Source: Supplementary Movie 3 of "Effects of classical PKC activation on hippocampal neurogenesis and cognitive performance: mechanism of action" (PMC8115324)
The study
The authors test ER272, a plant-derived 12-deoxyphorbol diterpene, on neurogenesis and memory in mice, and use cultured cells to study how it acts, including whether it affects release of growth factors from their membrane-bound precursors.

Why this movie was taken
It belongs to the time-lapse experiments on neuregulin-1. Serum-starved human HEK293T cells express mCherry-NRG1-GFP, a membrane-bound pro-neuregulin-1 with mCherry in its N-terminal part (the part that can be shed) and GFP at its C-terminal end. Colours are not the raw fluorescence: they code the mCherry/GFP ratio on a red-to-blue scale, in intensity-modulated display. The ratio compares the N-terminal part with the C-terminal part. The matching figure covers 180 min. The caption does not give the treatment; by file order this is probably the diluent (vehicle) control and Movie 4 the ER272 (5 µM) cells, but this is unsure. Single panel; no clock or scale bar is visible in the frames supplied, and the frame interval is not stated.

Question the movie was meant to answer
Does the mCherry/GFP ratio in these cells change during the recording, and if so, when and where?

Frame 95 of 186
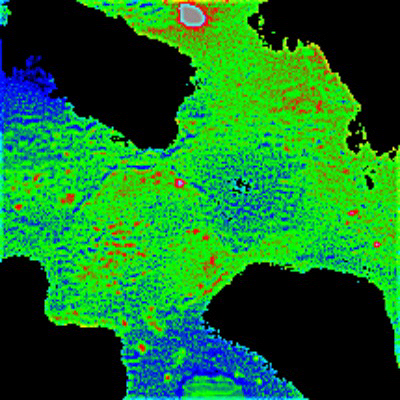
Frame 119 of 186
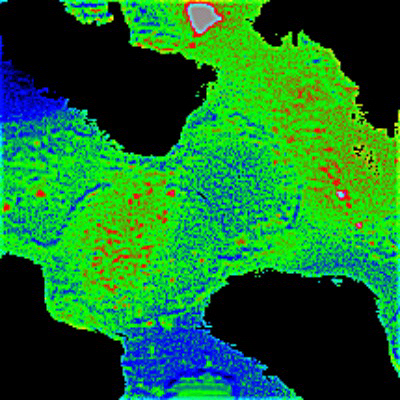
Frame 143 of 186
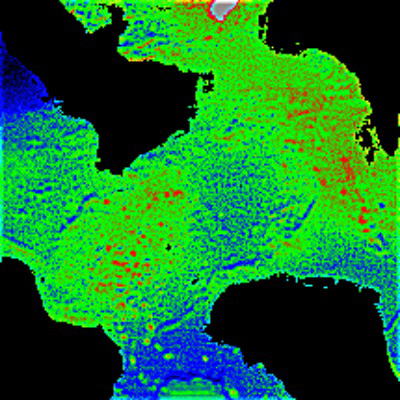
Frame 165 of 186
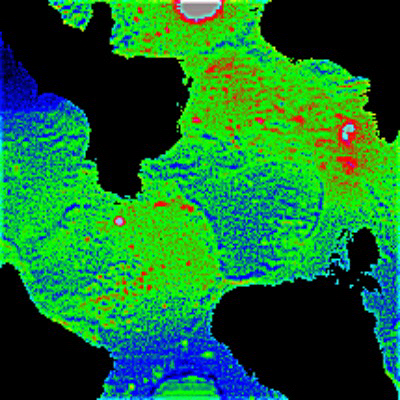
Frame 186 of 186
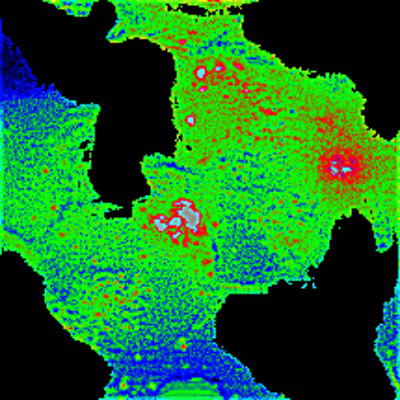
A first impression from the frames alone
High-ratio puncta condense into compact, off-scale hubs late in the recording. Frames: in the right-hand cell, scattered and aligned high-ratio puncta become a rod (about 149-154), then spots, then one focus with a diffuse, roughly radial halo of smaller puncta (175-186). In the lower-central cell, puncta line up along the low-ratio area's border (175) and condense into a lobed off-scale body (180-186). The background predicts a change in ratio, not this reorganisation. Established: microtubule minus-end transport can gather endosomes and lysosomes near the centrosome, and acid dims GFP more than mCherry. Also established: sustained classical PKC activation gathers recycling endosomes into a juxtanuclear compartment, the pericentrion. Inference: these are acidic or retained mCherry-rich compartments pulled to an organising centre. If the treatment assignment were wrong, a PKC-driven hub would become a serious option. Aggregated precursor or Golgi remains possible.

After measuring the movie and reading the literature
Red-rich spots form compact bodies in one field
In one field of vehicle-treated human cells carrying a two-colour growth-factor reporter, two bodies where red strongly outweighs green were seen to form and a third entered or formed at the image edge; they are probably acidic vesicles that dim the green tag, but this was not tested here.

The tests that would decide the cause cannot be run on these files. There is no separate channel after time zero, no organelle or centrosome marker, no inhibitor of acidification or microtubules and no z-stack. Acidity and transport are therefore untested in all three bodies.

What is seen is a set of compact off-scale bodies in one field of vehicle cells. Two of three were followed as they formed; the third came into view at the top edge from about frame 79, so such bodies are not confined to late frames. In the lower cell the off-scale area goes from near zero to about 800 pixels between frames 173 and 185, as puncta along a border merge into a lobed body about 5 µm across. In the right cell a rod builds, disperses, and a haloed focus appears later. I could not show that one becomes the other.

For one of the three bodies, the lower, there is a measurement of gathering. A diffuse high-ratio dome, stopping sharply at the cell border, fades as the body grows, while the regional mean stays constant. That fits concentration inside one cell, but also a change of focus in widefield imaging. Several results go against simple gathering. The regional mean had already risen during frames 141–167. The visible puncta elsewhere in the cell lost far too little to supply the body. The right halo is nearly isotropic, and a gap opens beside that cell. Slight masking in the dome suggests dim signal, where background error matters.

Fig. 5E prints this field as Control and shows the bodies at 180 min, so a PKC-driven pericentrion is unlikely. None of the three other movies contains an off-scale body, but each shows about two cells, so no treatment effect is claimed.

The best account, about 50%, borrows its mechanism from PMC4929465: in HEK293T cells an almost identical reporter gave mCherry-only dots that bafilomycin abolished, leaving two-colour vacuoles co-localised with Rab7. Starvation-induced lysosome clustering is also published, though with amino acids withdrawn too. What remains new is the time course in two bodies of one field. The passages read in the source paper do not mention it, and its whole-cell means would average it away; its Supplementary Figures 1–8 were not supplied. The modest, practical point is that compact high-ratio spots in this assay need not be unshed ligand at the membrane.

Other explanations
1. The same compartments changing height or focus as cells change shape (about 27%; may add to the main one). For: widefield 40x/0.95 air objective, isotropic right halo, constant mean in the lower region, gap opening beside the right cell. Against: the lower dome ends sharply at a cell border; no step in control texture; puncta line up. Not tested: no z data.

2. Engulfed, overlying or adhering mCherry-rich debris (about 13%). For: passing patch at f160; solid top body of unseen origin; a GFP-poor red tail in the Gö6850 row maps to the same grey; excess beyond visible puncta. Against, for the lower body only: gradual assembly and confinement to one cell.

3. Aggregated precursor, aggresome or Golgi retention (about 8%). An intact precursor carries both tags, so GFP loss or a folding difference is also needed. Not tested.

4. PKC-driven pericentrion (about 2%). The field is labelled Control, and the ER272 movie has no off-scale body.

5. Pure display artefact (noise, misregistration, bleaching): unlikely for compact, local bodies lasting several frames, but background error could inflate the dome.

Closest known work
PMC4929465 (opened, passages; nearest): N-CISSOR, mCherry-NRG1-GFP in serum-starved HEK293T, ratio images every 1 min. Same: design, cells, intracellular mCherry-only dots, assigned by bafilomycin and Rab7 to endocytosis followed by GFP quenching. Differs: zebrafish NRG1, 1 h recording. Left as new: only the time course in 2 bodies of one field, i.e. formation of micrometre-sized bodies, not mentioned in the passages read; its movies were not seen.

PMC4893818 (opened, passages): serum and amino-acid withdrawal clusters LAMP1 lysosomes near the nucleus via FLCN–Rab34–RILP. Differs: amino acids also withdrawn, 4 h, no NRG1; nuclear position is not established here.

PMC3823608 (opened, passages): sustained PKC activation gathers recycling endosomes in the pericentrion. Differs: needs PKC; this field is vehicle.

PMC8205096, PMC11864615, PMC6961211 (search results only): pH-sensitive or tandem reporters of lysosomal delivery; no NRG1.

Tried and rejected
- Wrong treatment with a PKC hub: rejected, the field is labelled Control.
- Spliced or repeated frames, or a global step: rejected.
- 'Late only': rejected, a third body from about f79.
- Arrival of new material, suggested by the 13-fold excess: weakened for the lower body by the constant mean, not excluded, because ratios do not add.
- Defocused external debris as source of the lower dome: weakened by the sharp border; not tested for the right or top body.
- Right rod as direct precursor of the final focus: not established; peak tracking jumps between spots.
- Frame 160 as part of the hub: rejected, one-frame transient.
- Not run, call limit reached: constant-mean test on the right body, cell segmentation and a per-cell count.

